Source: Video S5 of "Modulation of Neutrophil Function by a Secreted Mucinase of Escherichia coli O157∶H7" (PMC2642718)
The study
The authors take neutrophils purified from the blood of healthy human donors, expose them to StcE, a zinc-dependent protease secreted by the gut pathogen E. coli O157:H7 that cleaves mucin-type glycoproteins, and test how the cells behave. Comparisons include human serum albumin (HSA) as a protein control and E435D, a proteolytically inactive StcE mutant.

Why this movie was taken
It is one of six movies of non-directional (random) migration, with HSA, StcE or E435D, each with or without the chemoattractant interleukin-8 (IL-8). This one is StcE plus IL-8. Cells were plated on a fibrinogen-coated dish with StcE (12.5 µg/mL in the video legend; the methods say 8.33) for 30 min at 37°C, with IL-8 (1.25 nM) added for the last 5 min before imaging. Single panel, greyscale phase contrast, 20× objective, no fluorescent marker. One frame every 15 s for 10 min (41 frames). No clock or scale bar is printed in the frames.

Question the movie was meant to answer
How do neutrophils treated with StcE and stimulated with IL-8 move on a fibrinogen surface over 10 min, and what shapes do they take?

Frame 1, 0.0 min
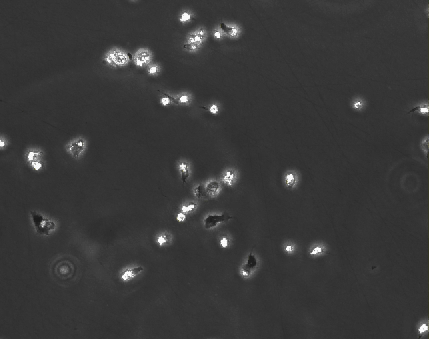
Human neutrophils crawl by pushing an actin-rich lamellipodium forward, gripping the surface with integrins, and pulling in a myosin-contracted rear, the uropod. On fibrinogen the main grip is known to come from the β2 integrin Mac-1, and IL-8, acting through CXCR1 and CXCR2, activates integrins and polarises actin. Because IL-8 here is uniform, it can stimulate movement but gives no direction. StcE cuts mucin-type glycoproteins, and the neutrophil surface carries such proteins, including CD43 and CD45, which are large and negatively charged and can limit contact. The movie asks whether cells treated with the protease still cycle through protrusion, adhesion and rear release.

After 30 min with StcE and 5 min with IL-8, the cells are already in mixed states of adhesion. Many are compact and phase-bright, so they are still thick and little spread, while several have flattened into thin, phase-dark sheets, some with a bright, thicker cell body at one end, which suggests polarity. A few bright cells carry thin dark processes; these could be stretched tails that have failed to detach or narrow protrusions, and only movement will tell. Several cells touch in pairs or small groups, and two near one such group are broad and granular, probably well spread. One frame cannot show migration.

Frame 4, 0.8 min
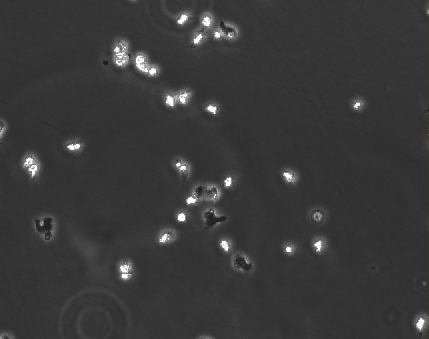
The cells' motility machinery is working after StcE and IL-8: they rapidly protrude, retract and release their rears, though many reshape more than they travel. Several thin processes vanish within about 15 s, so they were not permanently stuck. At one edge, a neutrophil leaves the field with its process trailing, which identifies that one as a uropod tail. Elsewhere the body barely shifts, so either a tail or a narrow protrusion could have retracted. Myosin II contraction and integrin release probably drive this.

One broad, granular cell pulls in to a compact, phase-bright form by 0.8 min, showing that spreading is reversible. Crowded cells also separate: in the upper cluster two overlapping cells part, one moving about a cell diameter. The flattest, phase-dark cells change outline but stay nearly in place, probably because adhesion is broad and lacks one dominant front. Two isolated round cells hardly change. Without the controls, none of this can be credited to StcE.

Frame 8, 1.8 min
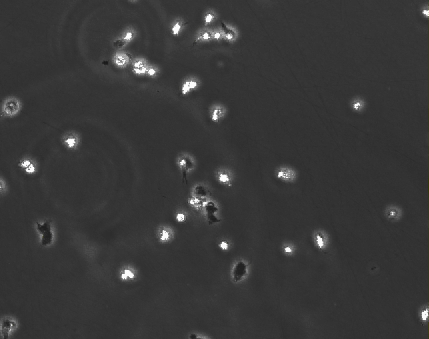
Protrusion, body advance and rear attachment are now visible in single cells. In the stacked pair at upper left, the upper neutrophil first flattens into a thin sheet. A thick, phase-bright body then builds on the side away from its neighbour, leaving the sheet behind, while the lower cell stays round and in place. The cell above the central cluster spreads a thin front while a forked process stretches behind it. The body moves only slightly, so this is probably a uropod whose integrins have not yet released as myosin pulls.

Movement remains uneven. A neutrophil entering at the left edge travels more than a cell diameter, while the flattest cells again mostly reshape within a diameter, which fits broad adhesion with no dominant front. One round cell at right shifts several diameters within 30 s and then nearly stops. It almost certainly arrived as the out-of-focus ring that crossed the field at about five diameters per 15 s and sharpened as it came, so it was floating, settled and then stuck. That motion is carried by the medium and should not count as migration.

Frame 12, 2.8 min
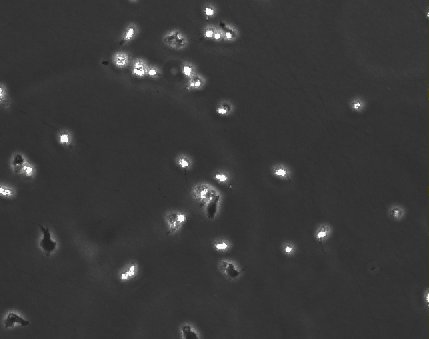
The neutrophils are turning over whole protrusion-and-retraction cycles within a minute, and some of the flattest cells are now polarising. The dark cell at lower left draws its ragged outline into a teardrop, its body shifting away from a thin tail. The flat cell below the centre moves about half a diameter away from a new spike. This weakens my earlier view that these cells lack a dominant front: probably one edge has won the actin while myosin narrows the rear.

The cell above the central cluster shortens its forked process to a thread and loses its front sheet, yet hardly moves. That makes a stretched uropod less certain. Its upper-right neighbour shows a clearer cycle: a thin process retracts, then a sheet spreads on the opposite side.

Contacts also change. One neutrophil below the cluster flattens and reaches a stationary round cell, while two paired bodies near the left edge draw out along a line and one spreads into a dark sheet, the two still touching. With uniform IL-8, these varied directions fit random motility.

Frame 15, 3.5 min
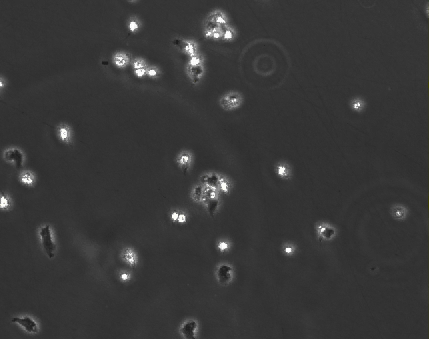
The neutrophils are now completing whole crawling steps, and these steps bring some cells together while separating others. The broad, granular neutrophil between the upper groups narrows within 15 s, and its body then advances about a cell diameter, leaving a thin, dark tail. It contacts the stacked pair, whose upper cell shifts toward it. This is clear front-rear polarity: probably actin drives the front while myosin pulls against a rear still held by integrins.

Contact is not a fixed state: a neutrophil joins the top cluster and another joins the central one, while the dark cell at the left edge leaves its partner with a tail trailing toward it. The cell that had spread against the round neighbour below the central cluster rounds up but stays beside it.

Polarity holds unevenly. The flat cell below the centre loses its spike and keeps shifting away from it, supporting a tail. The lower-left teardrop instead blunts its tail and tapers at the opposite end, so its earlier polarisation was not stable.

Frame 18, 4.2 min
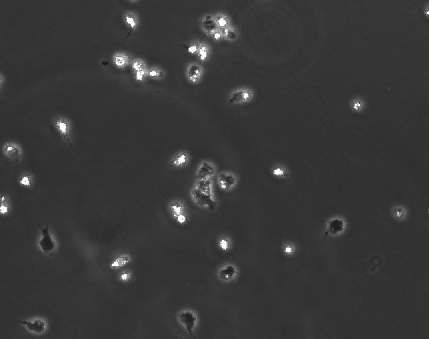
The neutrophils now show consistent front-rear polarity in several places at once. The flat cell at the bottom edge, the one at lower right, the one at lower left and the compact cell at upper left each advance up to about a cell diameter with a narrow process trailing behind. Their headings differ, as expected with uniform IL-8. The trailing processes support uropods, probably narrowed by myosin while integrins still hold.

The central cluster shows how quickly adhesion is remodelled. One member contracts to a compact body and comes free within about 15 s, then respreads into a flat cell beside the cluster over the next 30 s. The cell to the upper right of the cluster likewise flattens, then elongates and shifts, its thick body moving to the leading end. Higher up, the middle cell of a chain leaves its lower neighbour and stays with the upper one, so contacts remain selective and brief.

The isolated round cells still barely move, so activation remains uneven.

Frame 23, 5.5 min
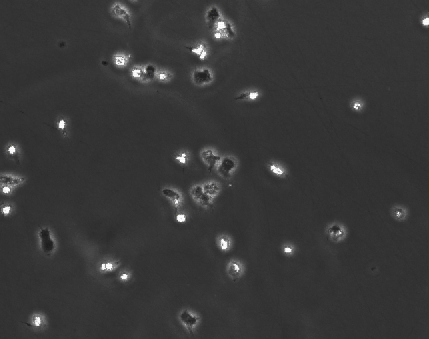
The neutrophils are still alternating spreading with contraction, and a clear crawling step now shows the sequence. The cell to the upper right of the central cluster flattens a front by 4.8 min, then its thick body moves into it while a thin tail stretches behind. That fits actin pushing first, with myosin drawing the body forward while rear integrins still hold.

The central cluster splits. The flat neighbour joins its top cell by 4.5 min, and by 5.0 min both have separated from the lower cells, the neighbour trailing a tail. The neutrophil left of the cluster, compact at 4.2 min, respreads away from its stationary round partner, its thick rear still near it. Another at upper left flattens as it advances, tail behind.

Polarity was less stable than I suggested at 4.2 min: the lower-right cell loses its tail and rounds, and the lower-left one contracts with its tail still out, both with little net travel. Isolated round cells stay put.

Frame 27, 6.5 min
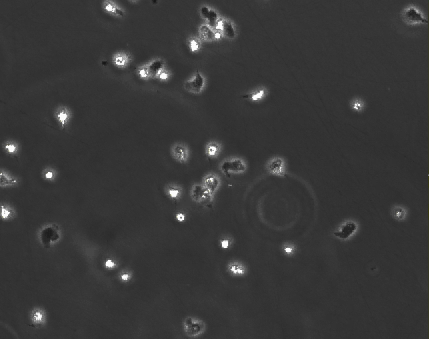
The neutrophils still re-form fronts after contracting, and several now crawl by the same sequence. The flat cell below the top cluster contracts and narrows by 6.0 min, then spreads a thin sheet on one side while its dark body draws to a tail on the other. At the upper right edge, a cell enters, flattens and advances with its tail trailing. The lower-right cell, rounded earlier, elongates and moves off with a tail, so losing polarity was temporary. Probably Rac-driven actin restarts at a new edge while myosin gathers the rear.

Contacts turn over too: one cell joins the top cluster as a sheet while its companion stays compact, and the cell left of the central cluster rounds up, parting from its stationary partner.

At the left edge, a compact neutrophil leaves its flat neighbour and travels about three diameters steadily, without a visible front or tail. It may be weakly attached and drifting, so crawling is uncertain. The isolated round cells remain still.

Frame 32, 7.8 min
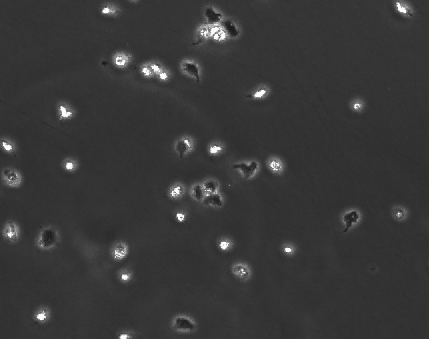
The neutrophils can now be seen reversing polarity as well as losing it. The flat cell below the top cluster loses its upper tail, flattens, and by 7.2 min draws out a tail at the opposite end, then advances less than a diameter away from it. Uniform IL-8 does not fix the axis, so Rac-driven actin and myosin have probably swapped ends; in neutrophil-like cells, weakly polarised ones are the easier to reverse (PMC8595366).

Others hold their axis: the flat neutrophil that left the central cluster by 5.0 min advances nearly a diameter and a tail lengthens behind it, and another enters the top cluster, tail trailing. The compact cell beside a still, round partner at lower left spreads into a broad, granular form while moving away. That same cell had been broad and had moved around its partner at 3.5 to 4.5 min, so its compact spell was a pause. The middle cell of the upper-left chain does the opposite, contracting without detaching.

The compact cell travelling from the left edge stops by 7.0 min and stays fixed, never showing a front or tail. It kept the same heading as the floating cell that settled in the first two minutes, which strengthens the case for drift followed by attachment.

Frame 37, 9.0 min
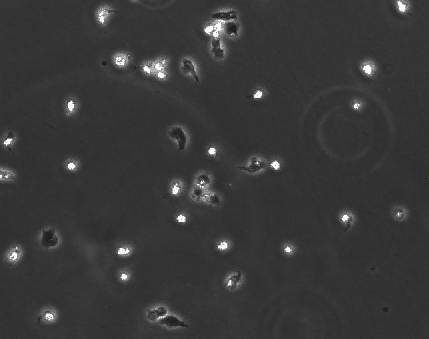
The neutrophils' crawling now shows the limits set by rear release, and perhaps by neighbours. The flat neutrophil that left the central cluster advances until it touches a round neighbour by 8.2 min, but its tail tip hardly moves. The cell lengthens and its body then makes little headway, either because rear integrins still hold or because the neighbour blocks its path; the frames cannot separate these. The neighbour contracts, though contact need not be the cause. The cell above the central cluster gathers in, then flattens and advances about half a diameter, tail behind.

One neutrophil spreads out from beneath the top cluster, still touching it. At lower left, a compact cell flattens from 8.0 min and is compact again by 9.0 min, a full cycle with little travel.

Unattached cells also reach this surface. One at upper right jumps about three diameters in 15 s, too fast for crawling. Another enters at the bottom, shifts over a diameter in 15 s, slows, then spreads against the flat neighbour. Both follow the heading of the earlier drifting cells, as does a passing speck of debris, while crawling cells go several ways. So the medium is probably carrying weakly attached cells until they adhere, and the second cell's spreading shows that a settled cell can still spread.

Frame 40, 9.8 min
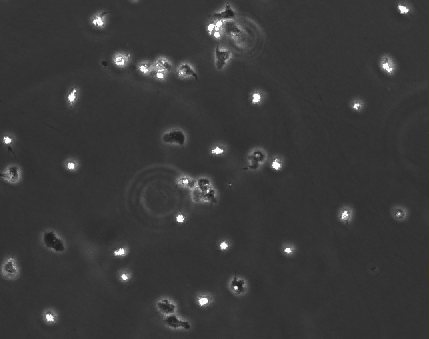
The neutrophils are still steering by growing fronts in new places. The flat neutrophil from the central cluster, stalled with its tail anchored, spreads sideways and turns alongside its round neighbour. Its tail shortens, so this front probably formed before the old rear had fully released. The flat cell above the cluster similarly loses its tail and spreads sideways.

Contacts keep changing. The compact cell left of the central cluster spreads by 9.2 min, extends toward the cluster by 9.5 min and joins it, while the cell beneath the top cluster breaks free and broadens. At lower left, a flattened neutrophil advances nearly a diameter, its rear briefly pointed. Two processes, at lower right and lower left, retract with little travel.

A compact cell appears beside the bottom pair at 9.5 min and shifts over a diameter by 9.8 min along the same heading as the earlier drifting cells, so it is probably settling and drifting. Out-of-focus rings show others still floating. Crawling therefore persists to the end, but unevenly, and StcE's contribution needs the controls.

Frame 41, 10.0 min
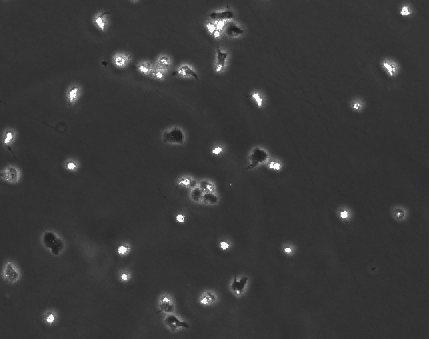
The neutrophils are still remodelling fronts and rears in the last 15 s, with most bodies shifting less than a diameter. The flat neutrophil from the central cluster flattens into a broad sheet that reaches its compact neighbour while its tail remains out, supporting the view that a new front forms before the old rear releases. The cell below the top cluster narrows, its thick body gathering at the end away from a thin process, probably as myosin contracts a broad sheet into a polarised form. At the left edge, a body extends away from a tail whose tip stays put.

The compact cell beside the bottom pair broadens and turns granular almost in place, so, if it drifted in, it has probably now adhered.

Over 10 min, the cells show intermittent, multidirectional crawling and reversible shape changes, while some stay compact. Fibrinogen adhesion and motility therefore persist after StcE and IL-8; whether StcE altered them needs the controls.

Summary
Neutrophils on fibrinogen crawl by pushing out an actin-rich front, gripping through integrins such as Mac-1, and contracting and releasing a myosin-rich rear. At 0.0 min the cells were already mixed: some thick and compact, others flattened, a few with thin processes. By 0.8 min processes were retracting and a broad cell had contracted, so spreading was reversible. From 3.5 to 4.2 min several bodies advanced in different directions with tails behind, as expected with uniform IL-8. Polarity was unstable: tails were lost and regrown, and one cell below the top cluster probably swapped front and rear between 6.5 and 7.2 min. Rear release sometimes lagged; a cell that had left the central cluster stalled with its tail anchored and a neighbour ahead near 8.2–9.0 min, then spread a new front by 9.8 min. Clusters exchanged members throughout. Some round cells barely moved for 10 min. A few others travelled faster than crawling or without a front, all on nearly one heading shared with floating debris, so the medium was carrying them until they stuck. Remodelling continued to 10.0 min.

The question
Neutrophils treated with StcE and IL-8 move in intermittent steps in many directions. Several traceable cells end about two to three diameters from their start, the flat lower-left cell only about one, and at least three round cells almost nowhere. Shapes interconvert: compact round, broad granular, flat sheet, teardrop, and elongated with a thin tail. The movie answers clearly for shape (0.0, 2.8, 5.5 and 7.8 min) and partly for movement, because there is no printed scale, some cells drift, and clustered identities are uncertain. Beside the companion movies, these cells covered roughly a third to a half of the distance of HSA cells with IL-8 over 2.75 min, and showed thin processes more often. E435D cells with IL-8, however, moved as little and showed about as many processes. StcE cells without IL-8 moved only about half as far as these, so they probably still respond to IL-8. One movie per condition, with drift in the HSA movies, cannot prove an effect, and the E435D likeness means the difference cannot be assigned to cutting by the protease from these movies.

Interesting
1. Rear release may limit travel. One neutrophil lengthened and stalled while its tail tip stayed put (7.8–9.0 min). StcE cleaves CD43 and CD45 on neutrophils and alters their adhesion (PMC6222108), but E435D cells also trail processes, normal uropods stick too, and this cell had also met a neighbour. The stall is clear; the cause is a guess. Test: measure tail lifetime with and without Mac-1 blockade in all conditions, with replicate movies.

2. The inactive mutant resembles the active enzyme here. E435D might bind mucins and hinder movement without cutting, or the fields may differ by donor, density or day. Low confidence. Test: repeat with cells of one donor on one day, and confirm CD43 cleavage in each dish.

3. Activity varies between cells under the same treatment. At least three round neutrophils hardly moved for 10 min, while a lower-left cell spread and moved, paused compact from about 5 to 7 min, then spread again by 7.8 min. Low activity may be temporary, or some cells may be damaged. Moderate confidence. Test: stain for viability, CXCR1/2, active Mac-1 and remaining CD43, then track for longer.

